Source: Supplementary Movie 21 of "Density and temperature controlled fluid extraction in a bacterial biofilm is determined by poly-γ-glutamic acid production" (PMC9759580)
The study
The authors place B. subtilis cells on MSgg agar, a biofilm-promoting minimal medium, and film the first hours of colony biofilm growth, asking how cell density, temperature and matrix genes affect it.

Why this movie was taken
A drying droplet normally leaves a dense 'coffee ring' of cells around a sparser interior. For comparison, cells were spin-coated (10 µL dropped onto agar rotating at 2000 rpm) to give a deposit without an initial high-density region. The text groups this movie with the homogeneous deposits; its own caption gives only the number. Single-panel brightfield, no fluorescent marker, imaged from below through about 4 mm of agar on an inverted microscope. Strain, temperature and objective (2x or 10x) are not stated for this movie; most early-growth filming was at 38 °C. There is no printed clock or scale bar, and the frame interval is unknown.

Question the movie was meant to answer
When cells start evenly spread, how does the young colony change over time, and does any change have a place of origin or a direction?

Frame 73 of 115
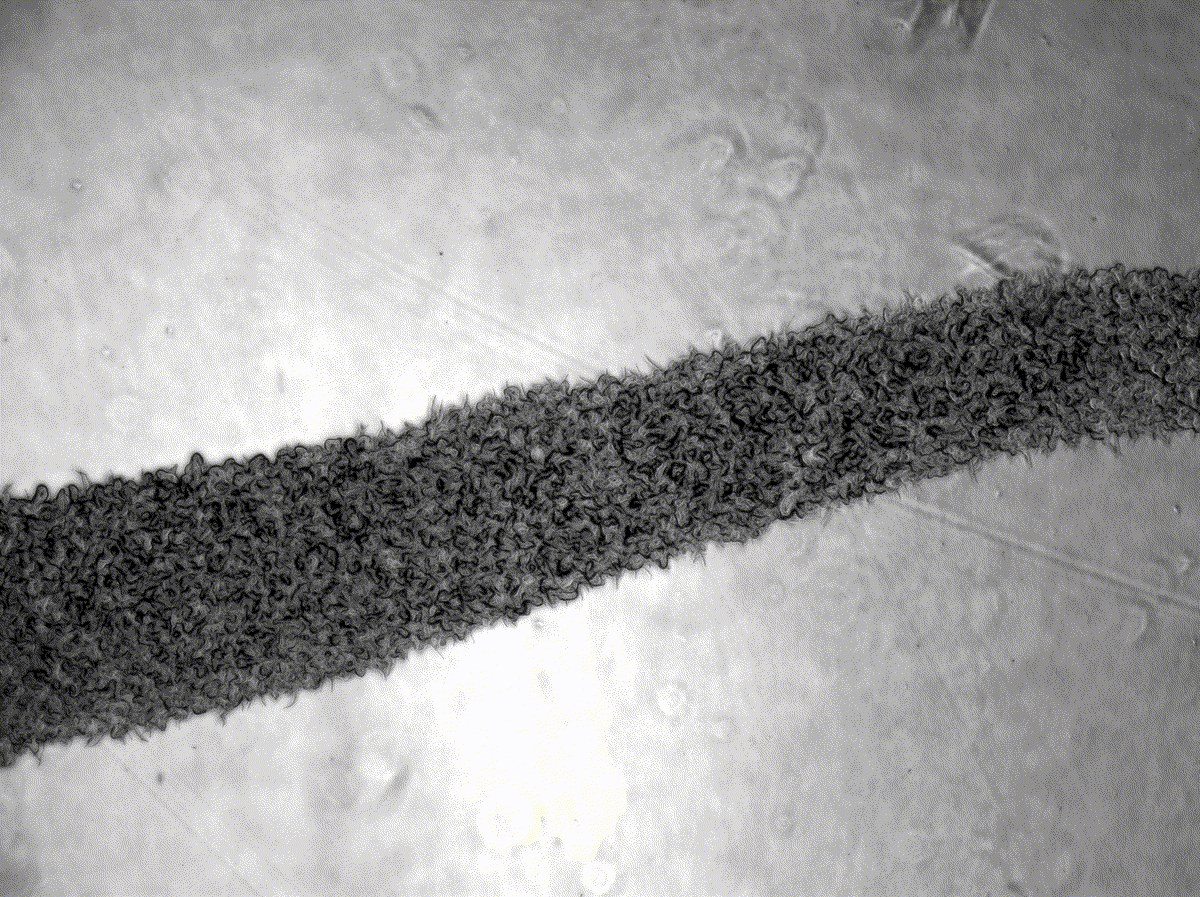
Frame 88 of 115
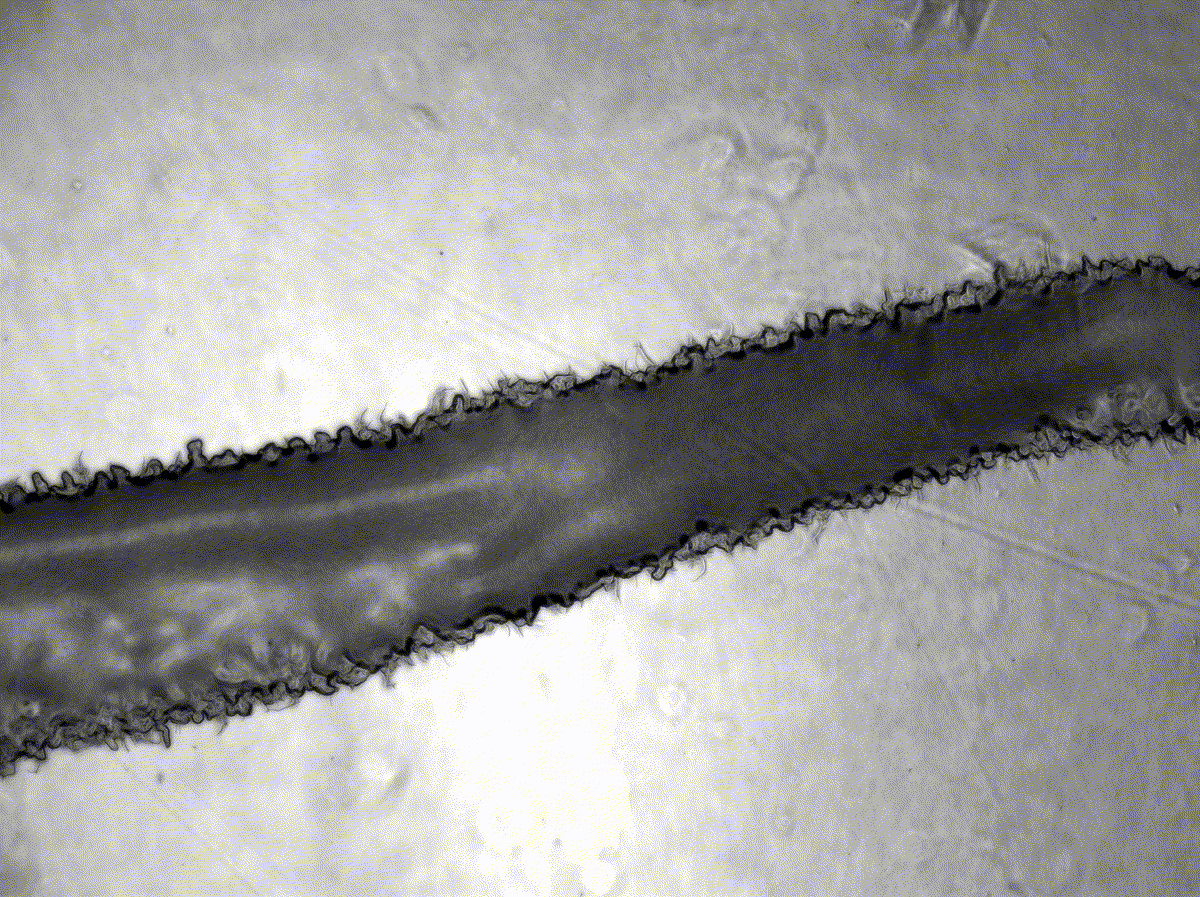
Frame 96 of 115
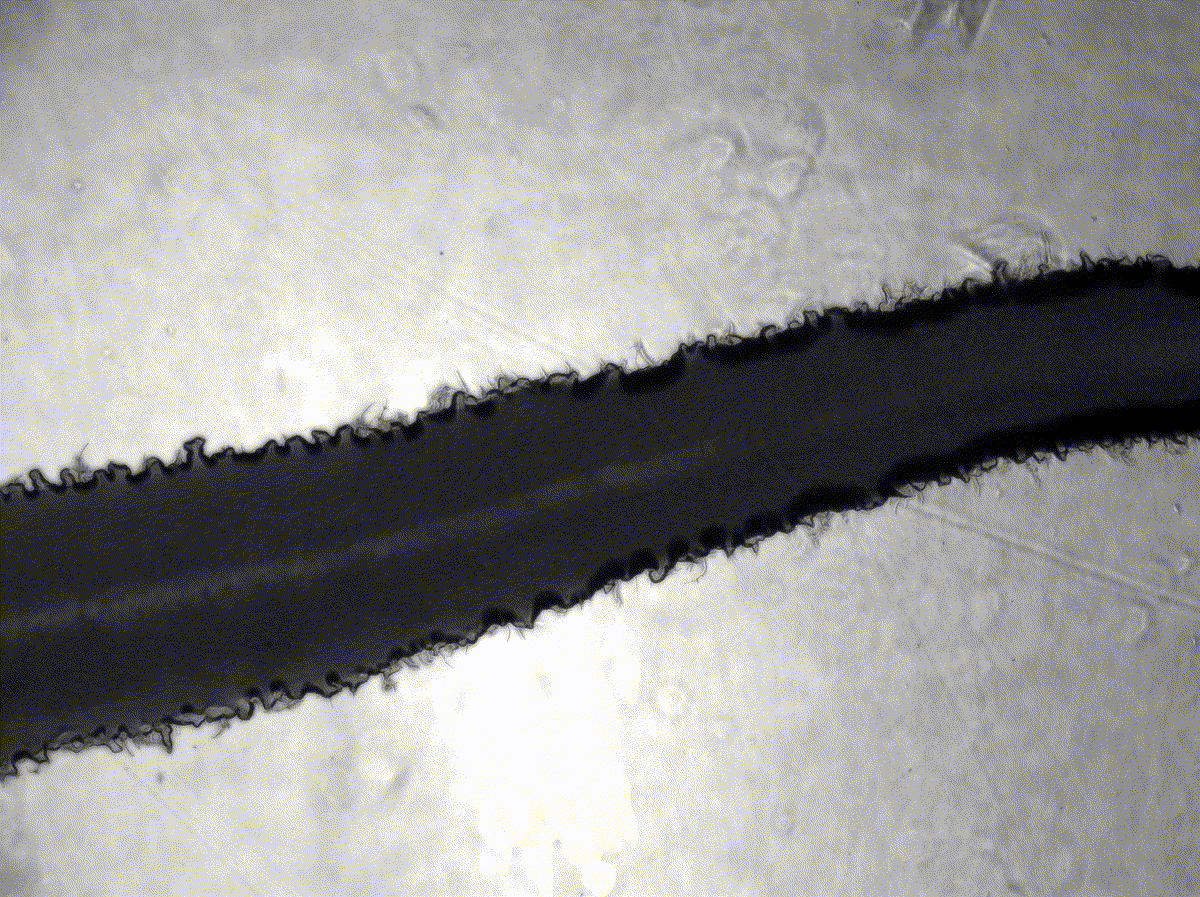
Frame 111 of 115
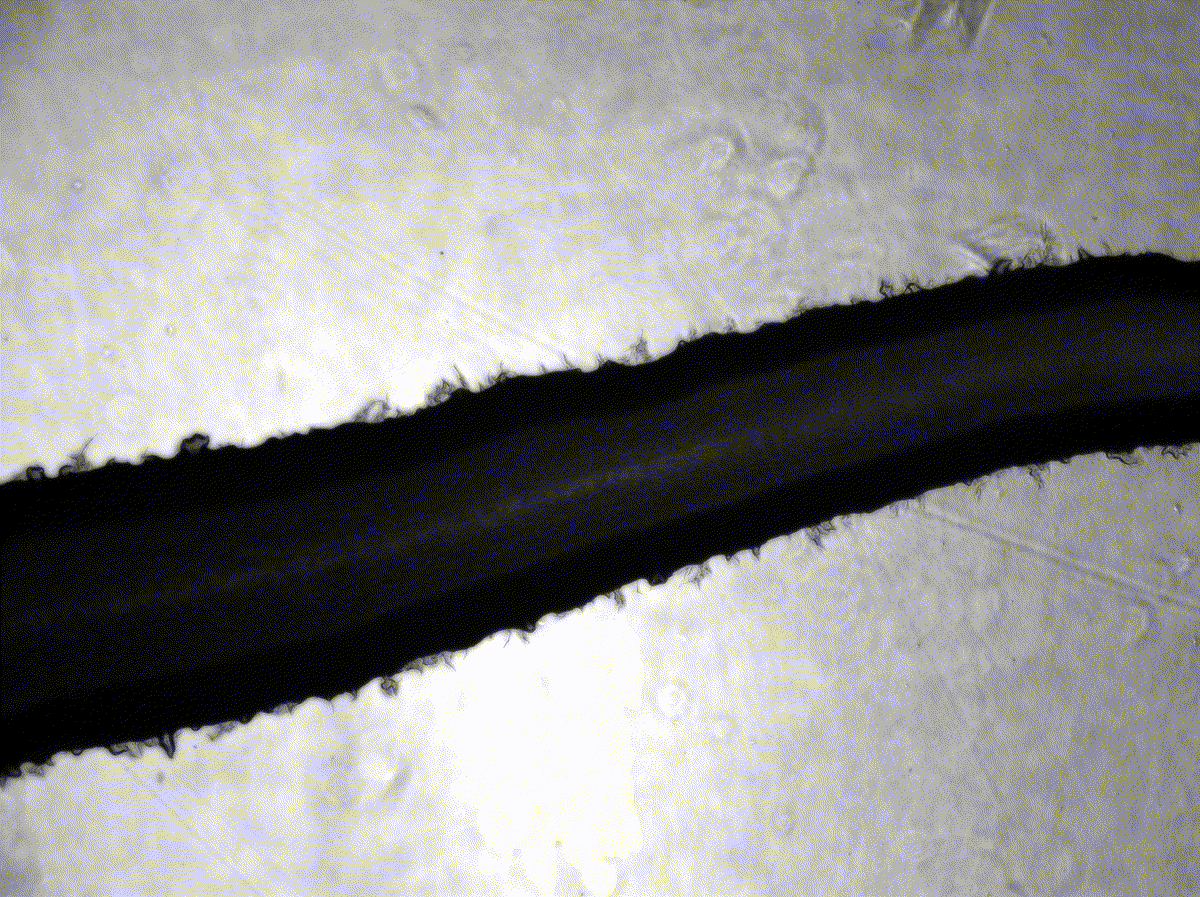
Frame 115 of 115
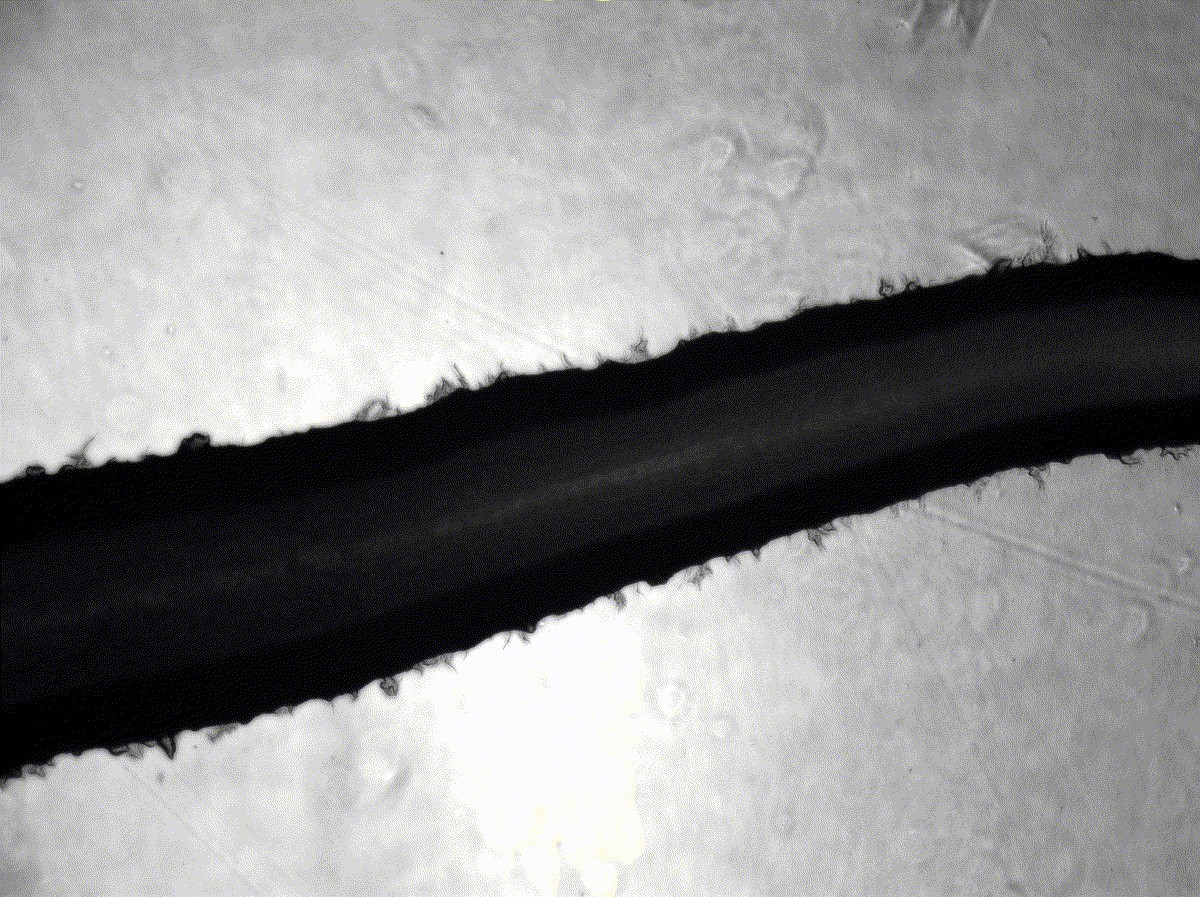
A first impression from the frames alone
The tip is among the last regions to smooth but among the first to form fused dark edge bands. Seen: at frames 85 and 88 the tip still carries strands and swirls while the adjoining narrower half is smooth, yet by 95-96 its borders already have continuous dark bands that the wide end lacks until about 101-105. The order of the two steps is reversed there. The edge bands therefore cannot simply time how long a region has been fluid. Inference: loosening may follow founder density or local physiology, while the edge bands follow cross-section geometry, since a narrow strip reaches a steep flank at a smaller height.

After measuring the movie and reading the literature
Narrow colony strip darkens its edges early
In one film of a thin strip of Bacillus growing on agar, continuous black edge bands came early at the narrow end even along a lower edge that was among the last places to turn smooth, so the bands do not simply time how long a spot has been fluid; that they mark steep liquid sides is likely but untested.

What could not be tested comes first: no height was measured, and in this single strip width changes steadily with position. Removing a straight trend removes the link between width and band timing (rho 0.09 and 0.22). The cause of the pattern is open.

What is seen: as this spin-coated strip of B. subtilis turns from tangled cell chains to smooth liquid, its interior loses texture and then black bands fuse along both borders. The first reader said the narrow tip does the first step late and the second early. This holds on 1 of 2 borders, in 4 of 4 windows, in one movie. The 'tip' is only where the strip leaves the picture; width falls from 274 to about 187 pixels. Its lower border smooths at frames 90-93, against 84-87 next door and 89-91 at the wide end; its upper border, at 87-88, is not late compared with the wide end. Bands fuse at 94-96, against 100-103 at the wide end, with a threshold corrected for uneven light. A few single windows elsewhere reach 93-94, so the right end is among the first, not the first. The lag between steps is 2.5 frames at the lower right and about 11-12 elsewhere. The bands therefore do not simply time how long a region has been fluid.

Likely meaning, inferred: black bands are steep liquid sides that refract light away. A narrow pinned ridge steepens with less fluid. In Movie 19, borders turn nearly black on a narrow fluid channel and lighten as it widens, in 4 of 4 transects. Several measurements limit this. The bands first deepen while that channel widens slightly, the overall width correlations are weak (-0.03 to 0.54), one transect stays dark to about 190 pixels, and in Movie 1 only the inner border vanishes while the outer stays dark. Fluid volume must matter as well as width.

Width accounts for 81% of the spread in band timing and smoothing time adds about 1%, but any other left-right gradient would do as well. That the fluid fills locally rather than levelling along the strip is a further inference.

The paper cites this movie only as fluid entering everywhere simultaneously and does not discuss edge bands or width in what I read and viewed. The nearest opened paper shows that a drop's dark annulus is refraction through its meniscus; capillarity is standard in swarm theory. What remains is a modest new case in one strip. Printed strips of set widths with height profiles would decide it.

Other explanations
(a) Bands time how long a region has been fluid. Against: lag 2.5 frames at lower right, 11-12 elsewhere; R2 0.04 lower. For: some association on the upper border (R2 0.34), which is lost once width is included. About 5%.

(b) Another left-right gradient (temperature, hydration, fluid uptake, growth) sets the order and width is incidental. For: collinearity, and detrending removes the width link. Not excluded; about 35%. Compatible with the bands being optical. Vignetting as a measuring artefact is reduced by the locally scaled threshold, which gives the same order.

(c) Cell thickening or the start of re-solidification. Against: bands lighten in Movie 19 (4 of 4 transects) and at the inner border in Movie 1. For: Movie 1's outer border stays dark, and the whole interior darkens late in the main movie. About 10-15%.

(d) Segmentation artefact. Against: visible by eye on both borders and at three thresholds.

(e) Fewer founders delay smoothing at the lower right. Untested: early texture there is contaminated by agar blemishes.

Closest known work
Nearest opened: PMC9317764 (opened): the dark annulus of a drop in brightfield is refraction through its meniscus; an earlier study by the same group, cited there, found annulus width grows with contact angle. Same optics; differs: confined oil/syrup drops, no bacteria. PMC9759580 (source, opened): same movie and fluid extraction, no analysis of bands or width. PMC6491038 (opened): thin-film theory of swarms and biofilms with osmotic uptake and curvature-set pressure; differs: spreading fronts, no strip width or bands. PMC4616241 (opened at keywords): surface tension restrains B. subtilis swarms; no strip-width effect in passages seen. Not opened: PMC9085812 (abstract), larger stable contact angles on narrow wet stripes, simulated; PMC12640341 (abstract), spherical-cap colony model; PMC9486643 (abstract), NCIB 3610 time-lapse.

Left as new: only that, in one fluidised biofilm strip, edge-band order follows width/position and not smoothing order.

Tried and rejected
First segmentation against background failed on the bright left; replaced by a late-frame mask. First smoothing threshold crashed; replaced by band-passed texture with a per-window threshold. A band threshold relative to the same-frame interior gave false onsets at 84-86 from wrinkled edges and missed late bands. Founder density from early texture was unusable (agar blemishes). Automated channel width in Movie 19 breaks at the bright centre line in some frames, notably transect 0, frames 86-89. No further tool calls remained for a direct test of width.

